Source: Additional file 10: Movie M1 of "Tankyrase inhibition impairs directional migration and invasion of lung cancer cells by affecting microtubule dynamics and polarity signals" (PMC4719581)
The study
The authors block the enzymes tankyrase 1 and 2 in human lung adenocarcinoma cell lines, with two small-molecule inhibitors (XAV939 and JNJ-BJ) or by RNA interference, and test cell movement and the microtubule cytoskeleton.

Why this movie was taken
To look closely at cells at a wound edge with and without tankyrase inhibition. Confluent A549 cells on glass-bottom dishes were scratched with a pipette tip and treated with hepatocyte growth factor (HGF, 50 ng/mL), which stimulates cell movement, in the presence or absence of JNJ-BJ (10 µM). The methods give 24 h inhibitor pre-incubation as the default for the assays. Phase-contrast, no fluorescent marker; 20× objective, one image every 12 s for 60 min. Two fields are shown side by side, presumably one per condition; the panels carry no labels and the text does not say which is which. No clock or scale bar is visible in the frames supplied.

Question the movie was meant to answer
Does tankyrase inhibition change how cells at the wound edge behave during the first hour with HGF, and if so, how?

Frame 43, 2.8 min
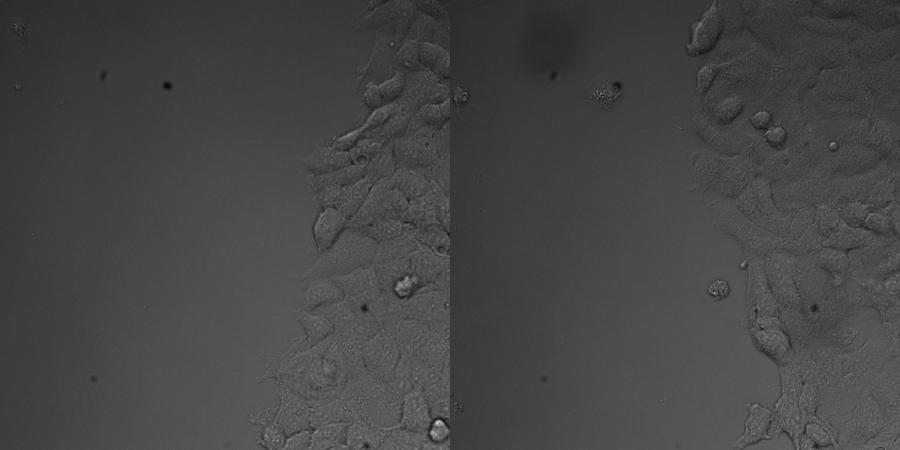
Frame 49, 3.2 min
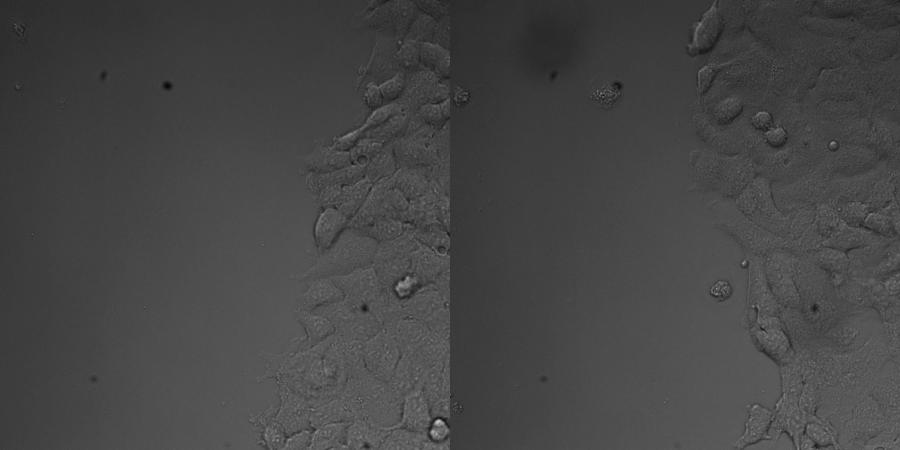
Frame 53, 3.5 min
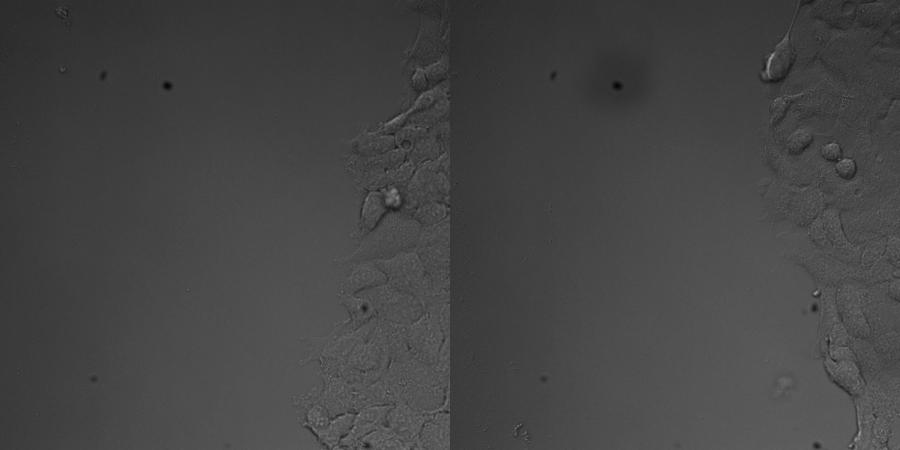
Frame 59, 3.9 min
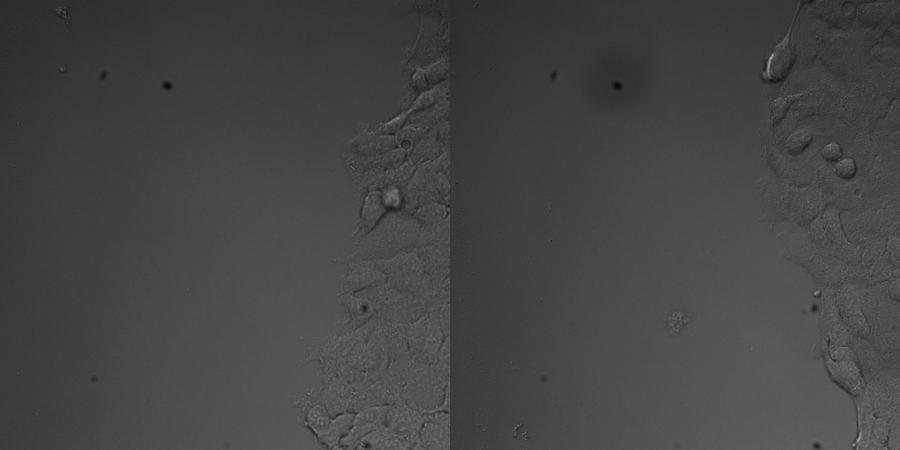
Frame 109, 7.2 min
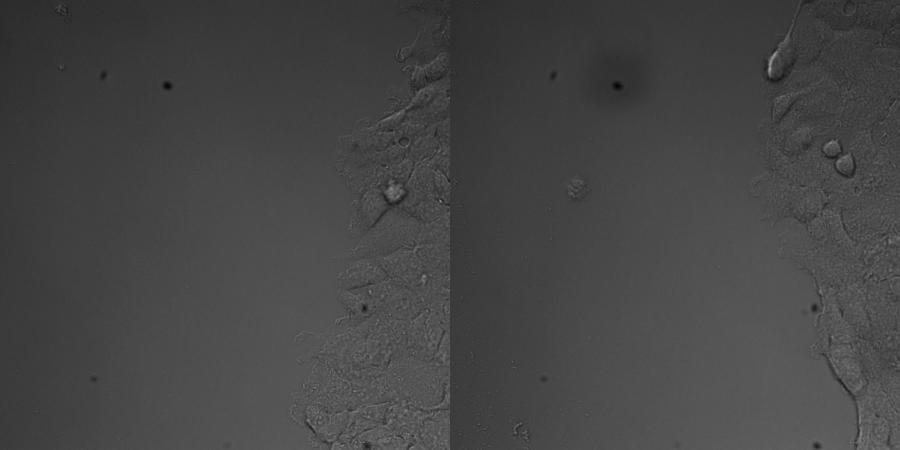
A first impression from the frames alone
Edge cells switch from drawing back to protruding soon after the dish disturbance. Seen: slow retraction for 3.3 min, a jump of both fields at about 3.4-3.5 min, then thin margins from about 4-5 min, widespread on the left and local on the right. Established: HGF acts through MET, PI3K and Rac, and Rac-driven ruffling can begin within minutes. Inference: HGF was added at the jump, making the first minutes an internal baseline. Flow, temperature or a calcium response to shear could also trigger it.

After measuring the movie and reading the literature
Edge protrudes after HGF; earlier retraction was drift
In the control field the wound edge starts to push outward within minutes of the moment the authors label as time zero of HGF treatment, whereas the slow "drawing back" seen just before it is mostly the whole picture drifting; whether HGF or the handling of the dish is the trigger is untested.

No HGF-free addition, MET inhibitor or second field exists, so the cause of the change cannot be tested here. What can be tested is whether the wound edge changes at the jump, and it does so clearly in one of the two fields.

The file holds 300 images at 12 s with one outstanding discontinuity, at 3.4 min, in both panels. The left field shifts about 44 px right and the right about 72 px; a glass speck on the left moves with its sheet while camera dirt stays put.

The "drawing back" before it is mostly drift. The left sheet slides about 2 px, interior as well as edge, and a proved glass speck slides similarly. With the sheet held still the edge moves 0.50 px (CI -0.47 to 1.56) left and 0.09 px right. About 1 px inward remains on the left, in 3 of 18 blocks, across a refocus. On the right the gap marks are inconclusive.

The protrusion survives the same correction on the left: 8 of 18 edge blocks advance more than 3 px in the 2.7 min after the jump against 1 of 18 before, at every threshold tried (7-9 against 0-1). The mean advance is about 4 px at 3 min and 15 px at 15 min. On the right it is 2-4 of 13 against 1-2 of 13 and depends on the threshold; the early difference between fields is not significant. Nor is the left switch clean: some ruffles are visible up to about a minute before the jump, and some blocks seem to start at the jump itself, where focus changes.

The paper's figure fixes the clock. Its "HGF 0 min" panels are the first images after the jump; "15 min" fits frame 277, 18.4 min, and "30 min" about frame 500, 33.3 min. The "60 min" label does not fit this zero, since the file ends about 56.5 min after it. HGF was therefore very probably added at the jump, with 3.4 min of earlier recording. The figure also identifies left as DMSO and right as JNJ-BJ.

The remaining biology is the paper's own: protrusion rises from about 20% of cells and is delayed by inhibitors (Fig. 3b), with APC following (Fig. 6). Ruffling within minutes of a growth factor is known elsewhere (PMC9264614). What is left is a clock offset and a finer onset in one control field; HGF rather than flow as trigger is inferred.

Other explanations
1. Flow, temperature or fresh-medium response, independent of HGF. For: identical timing; both fields visibly disturbed. Against: activity lasts the hour and includes the circular dorsal ruffles the authors mark in the control; the right field moved more yet responded less (confounded by the inhibitor). Untested; about 0.15 as main cause.
2. Spontaneous recovery after the scratch, already under way. For: pre-jump left ruffles, outward trend in images 8-16, about 20% protruding cells at 0 min in Fig. 3b. Against: 1 of 18 left blocks advance before, 8 of 18 after, in equal windows. About 0.1 as main cause; likely contributes.
3. Focus or registration artefact. For: refocusing at the jump moves 1-4 of 18 left blocks outward. Against: mean edge change across the jump -0.03 px or -0.2 to +0.5 px; the post-jump baseline removes it; growing ruffles are visible. Below 0.03 for the left protrusion; not excluded for the small right signal.
4. HGF present before frame 1, jump only a stage or lid event. Against: the authors' 0, 15 and 30 min labels count from the jump. For: their 60 min label does not. About 0.07.
5. True elastic recoil of the sheet as the retraction. For: residual about 1 px inward on the left, 3 of 18 blocks. Against: interior and glass speck move too. About 0.1 as the main part.

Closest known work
Nearest: PMC4719581, the source (passages, Figs 3, 5, 6 opened): same cells and movie; HGF-induced protrusion, slower with tankyrase inhibitors. Left over here: only the clock offset and the onset within about 2-5 min in one control field.
PMC9264614 (passages opened): dorsal ruffles in Hep3B within 1 min of EGF, peak at 5 min. Same kind of minutes-scale growth-factor response; different cell and ligand.
PMC3599651 (passages opened): HGF activates Rac in MDCK cells (6 h) and drives wound closure; no minutes-scale imaging.
PMC8867115, PMC3914813, PMC11974816, PMC5982755 (search openings only, not opened): HGF-dependent lamellipodia; incessant transient lamellipodia; TRPV4/calcium and lamellipodia; calcium after scratching. Leads, not tests.

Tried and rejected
Biological retraction as the main pre-jump motion: rejected on the left, less securely on the right. Switch at "both edges": narrowed to the left, since the right is not robust to threshold. Early left-right difference: not significant. Temporal-difference "ruffling" signal as onset marker: dropped, because refocusing, interior texture and floating cells raise it. Pre-jump baseline for block onsets: replaced by a post-jump baseline, because refocusing at the jump produced onsets at time zero. Figure "15 min" as 15 min on the movie clock: rejected, frame 227 does not match, 277 does. Checks failed on a library argument and were rerun as 8 and 9.

